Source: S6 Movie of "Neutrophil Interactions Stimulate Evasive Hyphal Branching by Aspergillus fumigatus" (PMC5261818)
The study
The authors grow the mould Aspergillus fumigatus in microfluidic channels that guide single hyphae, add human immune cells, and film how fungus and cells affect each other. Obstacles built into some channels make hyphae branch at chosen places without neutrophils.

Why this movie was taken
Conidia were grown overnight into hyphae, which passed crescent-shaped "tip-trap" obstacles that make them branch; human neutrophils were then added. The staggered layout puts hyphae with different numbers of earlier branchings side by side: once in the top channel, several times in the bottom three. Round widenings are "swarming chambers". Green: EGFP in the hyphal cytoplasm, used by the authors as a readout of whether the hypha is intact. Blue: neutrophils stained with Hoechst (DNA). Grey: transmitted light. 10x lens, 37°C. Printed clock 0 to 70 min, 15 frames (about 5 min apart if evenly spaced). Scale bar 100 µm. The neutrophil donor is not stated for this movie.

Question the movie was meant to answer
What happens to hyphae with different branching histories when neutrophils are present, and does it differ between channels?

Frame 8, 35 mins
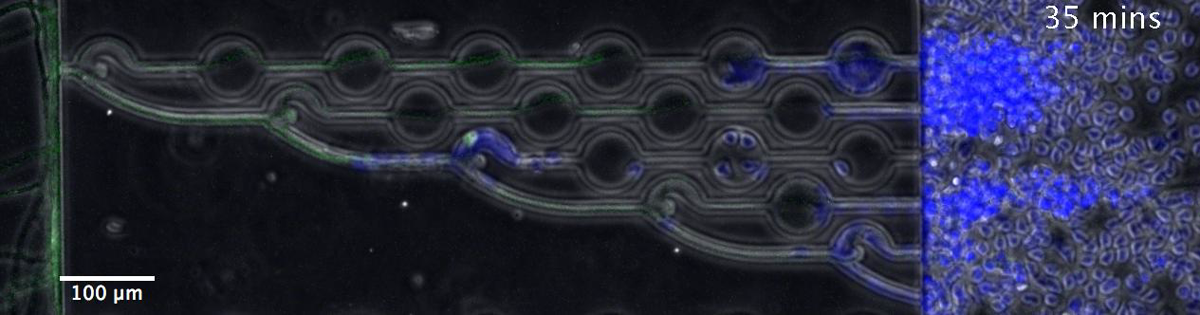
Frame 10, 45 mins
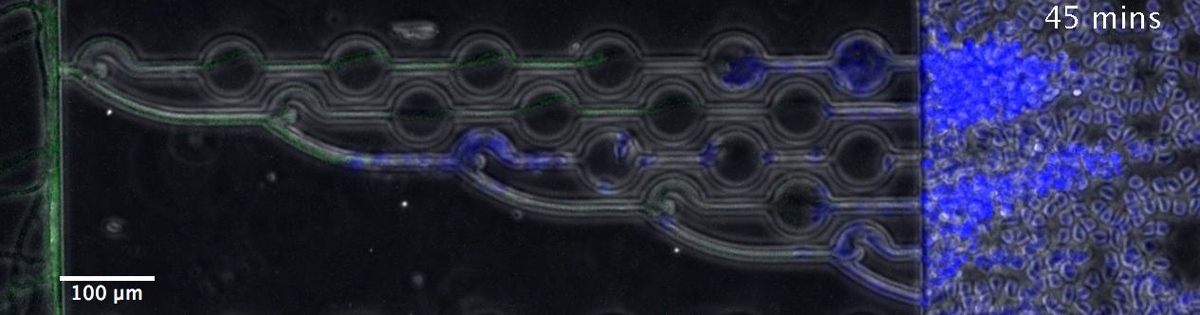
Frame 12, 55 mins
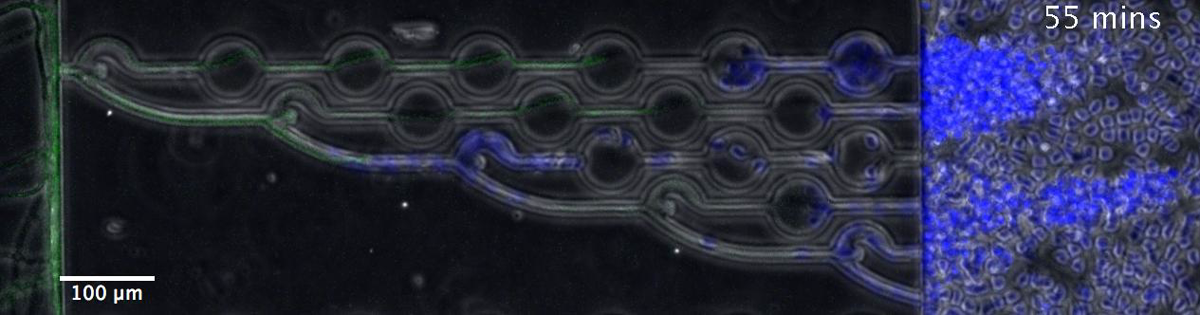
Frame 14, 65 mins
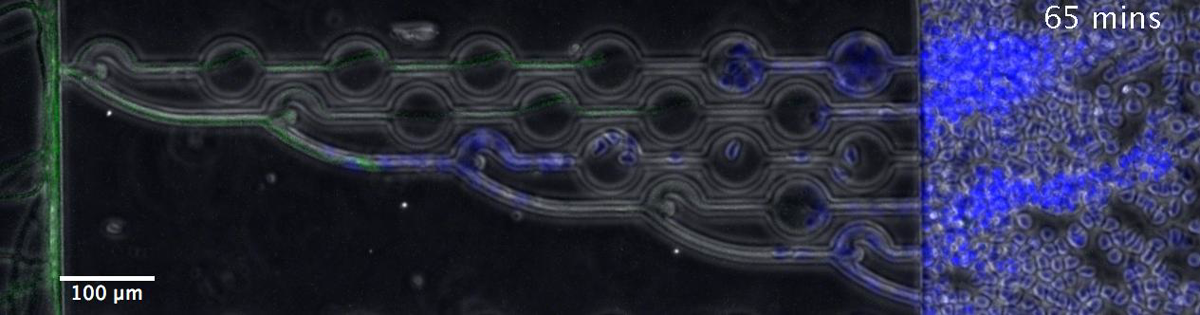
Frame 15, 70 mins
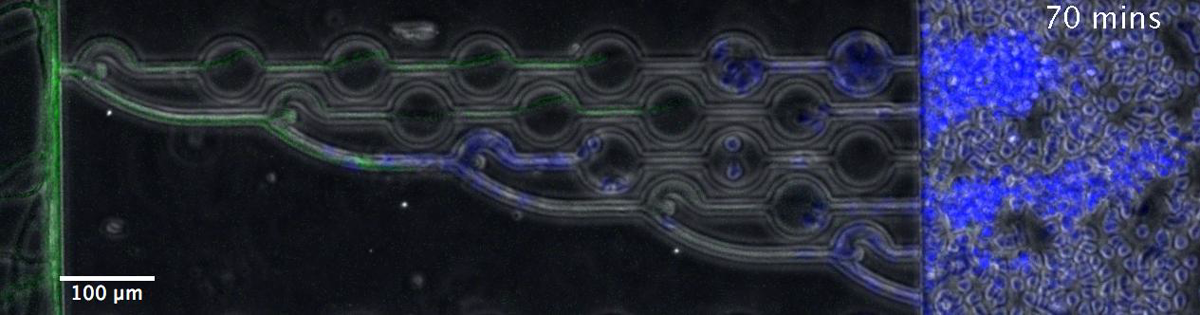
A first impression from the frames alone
Sealed stump under neutrophil contact swells, then sends a thin EGFP-positive process along the path of the emptied hypha. Seen: after a boundary that held from about 35 to 55 min, the stump brightens into a short swollen end at 60 min, lengthens by about 10 µm by 65 min, and by 70 min a thin process reaches about 30 µm further, at a rate similar to the early growing tips. Inference: the fungus is regrowing from a septum while neutrophils sit on it. Because the process follows the old hyphal track, it may be growing inside the emptied wall (intrahyphal growth, known in filamentous fungi). The dead wall would then act as a sheath between the new tip and the neutrophils. Slow seepage of cytoplasm past a plug is the main alternative.

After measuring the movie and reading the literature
Cut-off fungal stump pushes out under attacking neutrophils
In one channel of one movie, the surviving end of a mould filament whose far part neutrophils had emptied stayed put for about 15 minutes, then swelled and sent a thin green extension about 35-45 µm along the old filament's route; new growth is likelier than returning cytoplasm, but the movie stops too early to be sure.

The tests that would prove regrowth (wall dye, tip marker, photobleaching, later frames) do not exist for this movie, and the event is one hypha in one movie. What follows is seen once; its cause is inferred.

Neutrophils empty the more-branched hyphae here, and the paper scores that loss of EGFP as killing. The supply hypha leading to the third trap also loses its distal EGFP, and its surviving end lies among packed neutrophils. From 40 to 55 min that end stays at x 367-373 px. It brightens and widens at 60 min, moves about 14 µm by 65 min, and by 70 min a thin process reaches a further 20-31 µm. The first reader's observation is real.

Two cautions apply. The last frame is globally about 1.3 times greener, so apparent length is inflated; after correction the process is still there, and the top-channel boundary stays fixed, though the fainter channel-2 boundary flickers. And the 'sealed stump' had a history: green crept into x 352-376 between 25 and 35 min, about 5 µm off the original line. This may be an earlier attempt at growth or a hypha pushed aside.

Resumed growth is the best reading, about 60%. The stump swells first, local EGFP rises three- to fourfold, and upstream signal does not fall. The main rival, about 30%, is cytoplasm flowing back into the emptied compartment. In its favour, the front tapers, and 4-6 µm/min is fast against the paper's 0.3-2.7 µm/min and about 3.5 µm/min for an early tip here. Tip-sharpness controls varied too much to decide.

Growth inside the dead wall is not shown. The process matches the hypha's track at 5-20 min within about 1.5 px, but lies about 3 px below faint residue of the emptied hypha at 35-40 min, and no second wall is visible at 10x. A branch beside the old hypha, the paper's own evasive branching, fits as well or better. A septum and protection by the old wall are untested.

The paper does not report the event in the passages read; Fig 9B stops at 35 min. S1 and S2 gave no recognisable repeat; S5 has no neutrophils. Regrowth inside or around lysed compartments, and their refilling, are known under caspofungin; backup branching after cutting is known in A. niger; granulocytes can leave living compartments beside dead ones.

This is a single, probable new case of known behaviour, useful as a warning that loss of EGFP in a distal segment need not mean the hypha is finished.

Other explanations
1. Cytoplasm refilling or seeping through a reopened pore into the old compartment (about 30%). For: tapering front; speed above normal growth; the track at x 378-420 (y 166.6-167.8) lies within about 1.5 px of the hypha at 5-20 min; refilling of lysed compartments without a new tip is known under caspofungin. Against: the end first swells and brightens above upstream; upstream signal does not fall; a breached compartment should lose the signal again (untested, movie ends).
2. Evasive branch beside the emptied hypha (about 38 of the 60%). For: this is the paper's main phenomenon; the stump end at y 159 is about 5 px off the old track; residual signal of the emptied hypha in frames 8-9 lies at y 164-165, about 3 px above the process. Against: the track at 5-20 min, and the residue in frame 7 (y 165.8-166.5), match the process within 1-2 px. All offsets are near the colour resolution of the compressed video, and neutrophils may have moved the hypha.
3. Intrahyphal growth inside the dead wall (about 22 of the 60%). For: common early track; known behaviour after lysis. Against: no second wall is visible and the transmitted-light profile barely changes; the 3 px offset in frames 8-9.
4. Neutrophil carrying EGFP debris (about 5%). A bright green-white blob appears once, in frame 8. Against: the green is continuous with the stump, and blue falls where it arrives.
5. Display gain, drift or bleaching (about 5%): does not explain frames 13-14; gain explains part of the length in frame 15.

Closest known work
PMC12884456 (passages opened), nearest: A. fumigatus under caspofungin in microfluidics; new tips grow from the septum inside lysed compartments, and 33 of 81 lysed tips regain cytosolic fluorescence and growth without a new tip. Same: loss of cytosolic fluorescence, then its return along the same hypha. Differs: drug, not neutrophils. What is left as new is only the setting, one hypha among neutrophils.
PMC11069582 (passages opened): states that tips emerge behind blocked septa into or around lysed compartments, citing earlier work. Same geometry; drug.
PMC5519613 (passages opened): A. niger subapical compartments restart growth by branching after the neighbouring compartment is cut (30% to 93% for the second compartment). Same backup idea; laser damage.
PMC5960683 (passages opened): human granulocytes and A. fumigatus; living beside dead compartments, separated by septa; affected hyphae did not recover, others continued to grow. Nearest for neutrophils; no regrowth along an emptied hypha in the passages read.
PMC10174577 (passages opened): neutrophil killing read as loss of RFP; escape scored per germling; septa suggested as protective; no stump regrowth in those passages.
PMC5610538 (regenerative intrahyphal growth under caspofungin): not readable; known only by title and citation in checks.

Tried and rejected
Brightness jump in frame 15: real (1.29x) but does not create the process. Drift: rejected (walls within 0.1 px). Front sharpness as a test of growth versus leak: growing-tip controls varied too much; the result leans to leak. Transverse position as a test of inside versus beside: offsets of 1-3 px are near the colour resolution. Transmitted light for a second wall: no clear change. Early growth rate: the bottom tip moved about 17 µm in one interval, then slowed, so 'similar rate' is only roughly right; the process is faster. Same event in S1 and S2 montages: none recognised, a weak test at this power.

